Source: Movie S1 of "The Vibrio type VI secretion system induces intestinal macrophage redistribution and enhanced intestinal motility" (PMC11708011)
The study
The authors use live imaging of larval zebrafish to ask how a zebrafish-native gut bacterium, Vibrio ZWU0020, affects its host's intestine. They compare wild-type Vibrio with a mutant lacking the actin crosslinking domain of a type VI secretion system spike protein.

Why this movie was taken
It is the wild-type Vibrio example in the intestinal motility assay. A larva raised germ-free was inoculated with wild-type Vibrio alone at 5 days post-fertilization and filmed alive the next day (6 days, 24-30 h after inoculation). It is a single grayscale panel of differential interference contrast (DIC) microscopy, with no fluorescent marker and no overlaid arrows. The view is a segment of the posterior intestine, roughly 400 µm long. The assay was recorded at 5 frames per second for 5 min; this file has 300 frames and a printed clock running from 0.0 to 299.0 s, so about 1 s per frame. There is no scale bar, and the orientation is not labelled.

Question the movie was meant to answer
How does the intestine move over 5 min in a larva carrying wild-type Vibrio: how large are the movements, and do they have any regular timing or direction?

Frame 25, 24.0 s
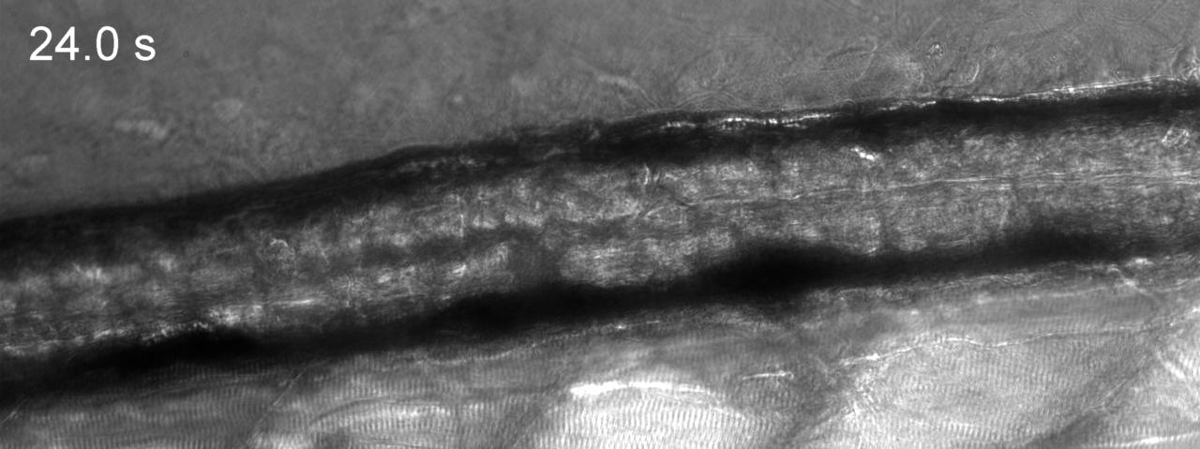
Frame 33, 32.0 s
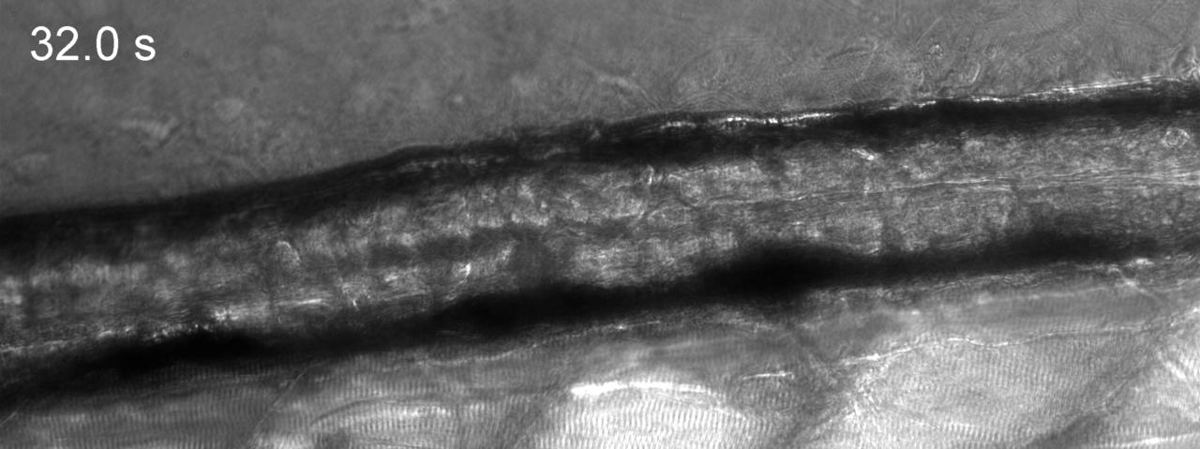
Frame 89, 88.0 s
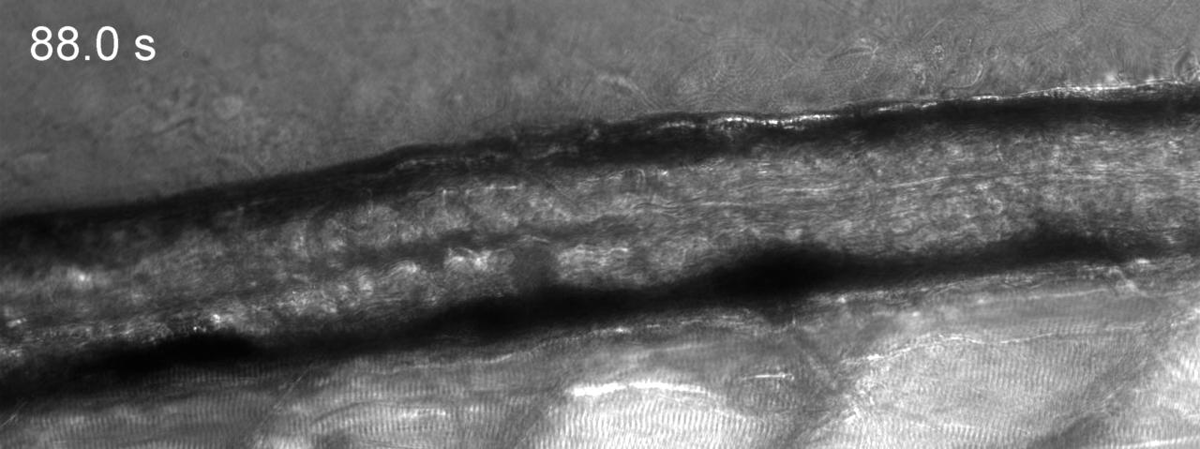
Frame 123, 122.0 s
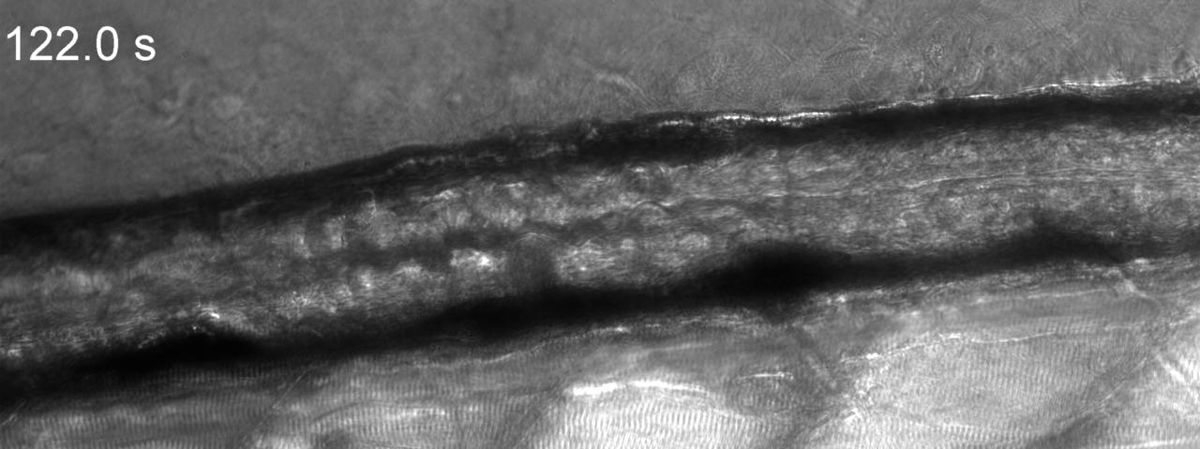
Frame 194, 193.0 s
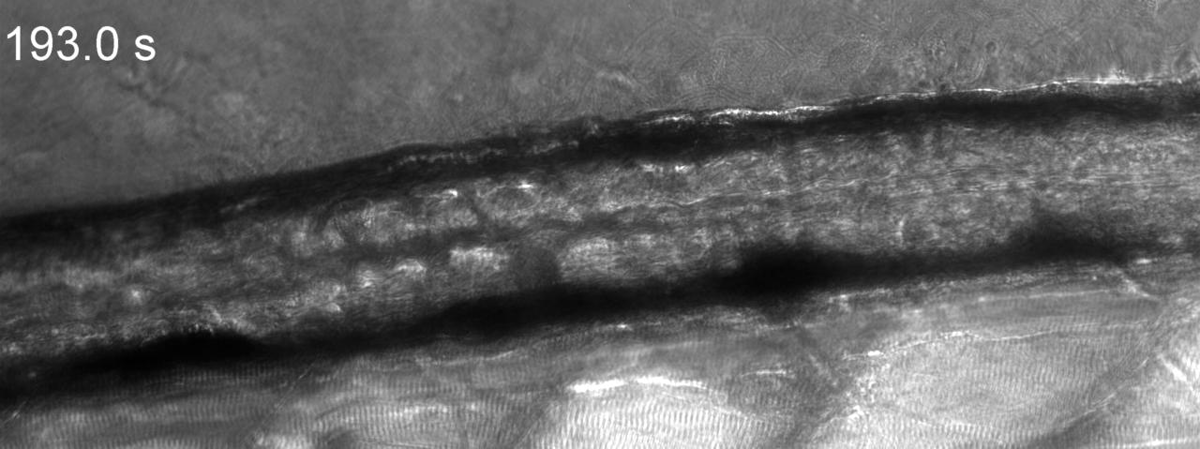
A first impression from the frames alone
The gut wall ratchets forward: its resting position shifts by roughly 10 µm toward the far end over the recording. The notes call the waves largely reversible, with little net displacement. Comparing resting or near-resting frames suggests otherwise. The crosswise edge holds almost the same place at about 24-68 s, lies clearly farther along the wave direction by 128-136 s, stays there at 162-205 s, and is slightly farther on at 239-299 s. The fleck moves the same way, by about 10-14 µm if the field is 400 µm long. The pigment patch and trunk muscle barely move. Most of the shift falls between about 93 and 128 s, around the fourth wave. One-way waves may therefore leave residual displacement that builds up, through viscoelastic creep, slip against surrounding tissue or a change in resting muscle tone. A permanent shift would also bias displacement or speed measures that assume a fixed rest position.

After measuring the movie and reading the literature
Beating fish gut shifts once and stays
In one baby fish carrying wild-type Vibrio, the far part of the gut wall did not return to its starting place after one of its regular waves: within about 35 seconds its resting position moved roughly 6 micrometres toward the far end, and it stayed at least that far along for the rest of the film.

Two limits come first. This is one fish, and the film carries no signal for muscle tone, lumen filling or depth, so the cause cannot be tested.

The gut beats about every 33-35 s with quiet gaps between waves. In the first two gaps the distal wall returns to the same place within about 1 µm. At the start of the third it is 2-3.5 µm on; from the fourth it is about 7-10 µm on, and it does not come back. On a regular grid, 1 of 8 rest-to-rest steps exceeds 10 px (median 16.3 px, ~5.7 µm); the other seven range from -1.0 to +4.3 px. In the large step 30 of 52 blocks pass a forward-backward check and 25 of 30 move more than 10 px, while 22 of 22 muscle and 5 of 5 pigment blocks stay still, and an imposed 20 px shift is recovered. The first reader's observation therefore holds for the distal wall, in direction, rough size and timing.

Evidence that went against it: matching over longer gaps is poor, and from frame 91 to 163 only 9 of 18 passing blocks show the shift. The crosswise edges change appearance, and late fleck matches are weak.

The ratchet explanation fits less well. All three landmarks slid 4.4-6.5 µm during the third quiet gap, before the wave, and one step dominates. Later waves added nothing clear at x~1000 and 2-3 µm near the fleck. The nearer gut also jumped in this step but later moved both ways, with reversals, so neither a steady ratchet nor a single switch describes the whole segment.

A change in resting tone or axial load is the simplest inference: the shift shrinks toward the far end, implying local shortening, and the body outline there sits farther out. But gut sharpness fell at the step while muscle sharpness did not, so some movement in depth is likely, and arriving contents remain possible.

The mutant-Vibrio film has 0 of 8 comparable steps, but its waves are far weaker; nothing ties the shift to Vibrio.

Figs 1, 2 and 4 and the supplement do not show it. Fig 4F shows gut shortening over hours, more than ten times slower. The paper's velocity-at-frequency measure should be little affected. Slow tonal length changes, and their poor capture by frame-to-frame methods, are already described in other guts. This is a real, modest, single-animal case of a known kind.

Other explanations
1. Ratchet, residual shift adding up wave by wave: 0.15. For: small gains at rests 2-3; fleck and x~900 gain 2-3 µm late; distal median +4.3 px at frames 200-236; the nearer part ends farther along than it began. Against: 7 of 8 distal steps are -1.0 to +4.3 px; the nearer part reverses at frames 163-200 and 268-296; much of the move precedes the wave.
2. Lumen contents or fluid arriving: 0.2. For: outline bulge. Against: nothing decisive; contents not resolved.
3. Roll or depth shift of the gut as the whole cause: 0.17. For: changed edge appearance, loss of gut sharpness, poor long-gap matching. Against: camera focus on muscle unchanged, median sideways shift in the step only -0.4 px, fleck matches at NCC 0.76-0.84 at frames 128-130. A partial contribution is likely.
4. Stage or fish drift: 0.03. Against: 22/22 muscle and 5/5 pigment blocks still. No isolated frame jump suggests a splice.

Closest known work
Nearest opened: PMC5900429 (passages read), a review of gut spatiotemporal mapping. Same: slow tonal length changes exist (caecal lengthening in receptive relaxation), are poorly caught by summing frame-to-frame motion, and displacement maps of fixed wall points can be made. Differs: other organs and animals. Left as new: one instance in a living larval fish with a slide before the wave.
PMC11708011 (source, passages read): same film; shortening over hours, not a rest shift within a film.
PMC8821699 (passages read): zebrafish larval gut, regular weak caudal movements 1.1-1.7 per min; passages read mention no lasting shift.
PMC3622892 (passages read): rabbit colon; tone, shortening, creep and hysteresis as general mechanics.
PMC10245550, PMC8874353, PMC13248669: abstracts only, not opened.

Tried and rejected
Frame-to-frame tracking through waves failed forward-backward closure (up to 34 px) and was discarded. Rests compared at fixed quiet frames mixed wave phase with position, ±16 px; early-rest frames were used instead. Dorsal blocks locked onto stationary pigment. Gut width by darkest band hit its search limits; the outline was remeasured. Isolated spikes in the fleck trace are mismatches during waves. A single-step claim for the whole visible gut was rejected because the nearer part moves both ways.

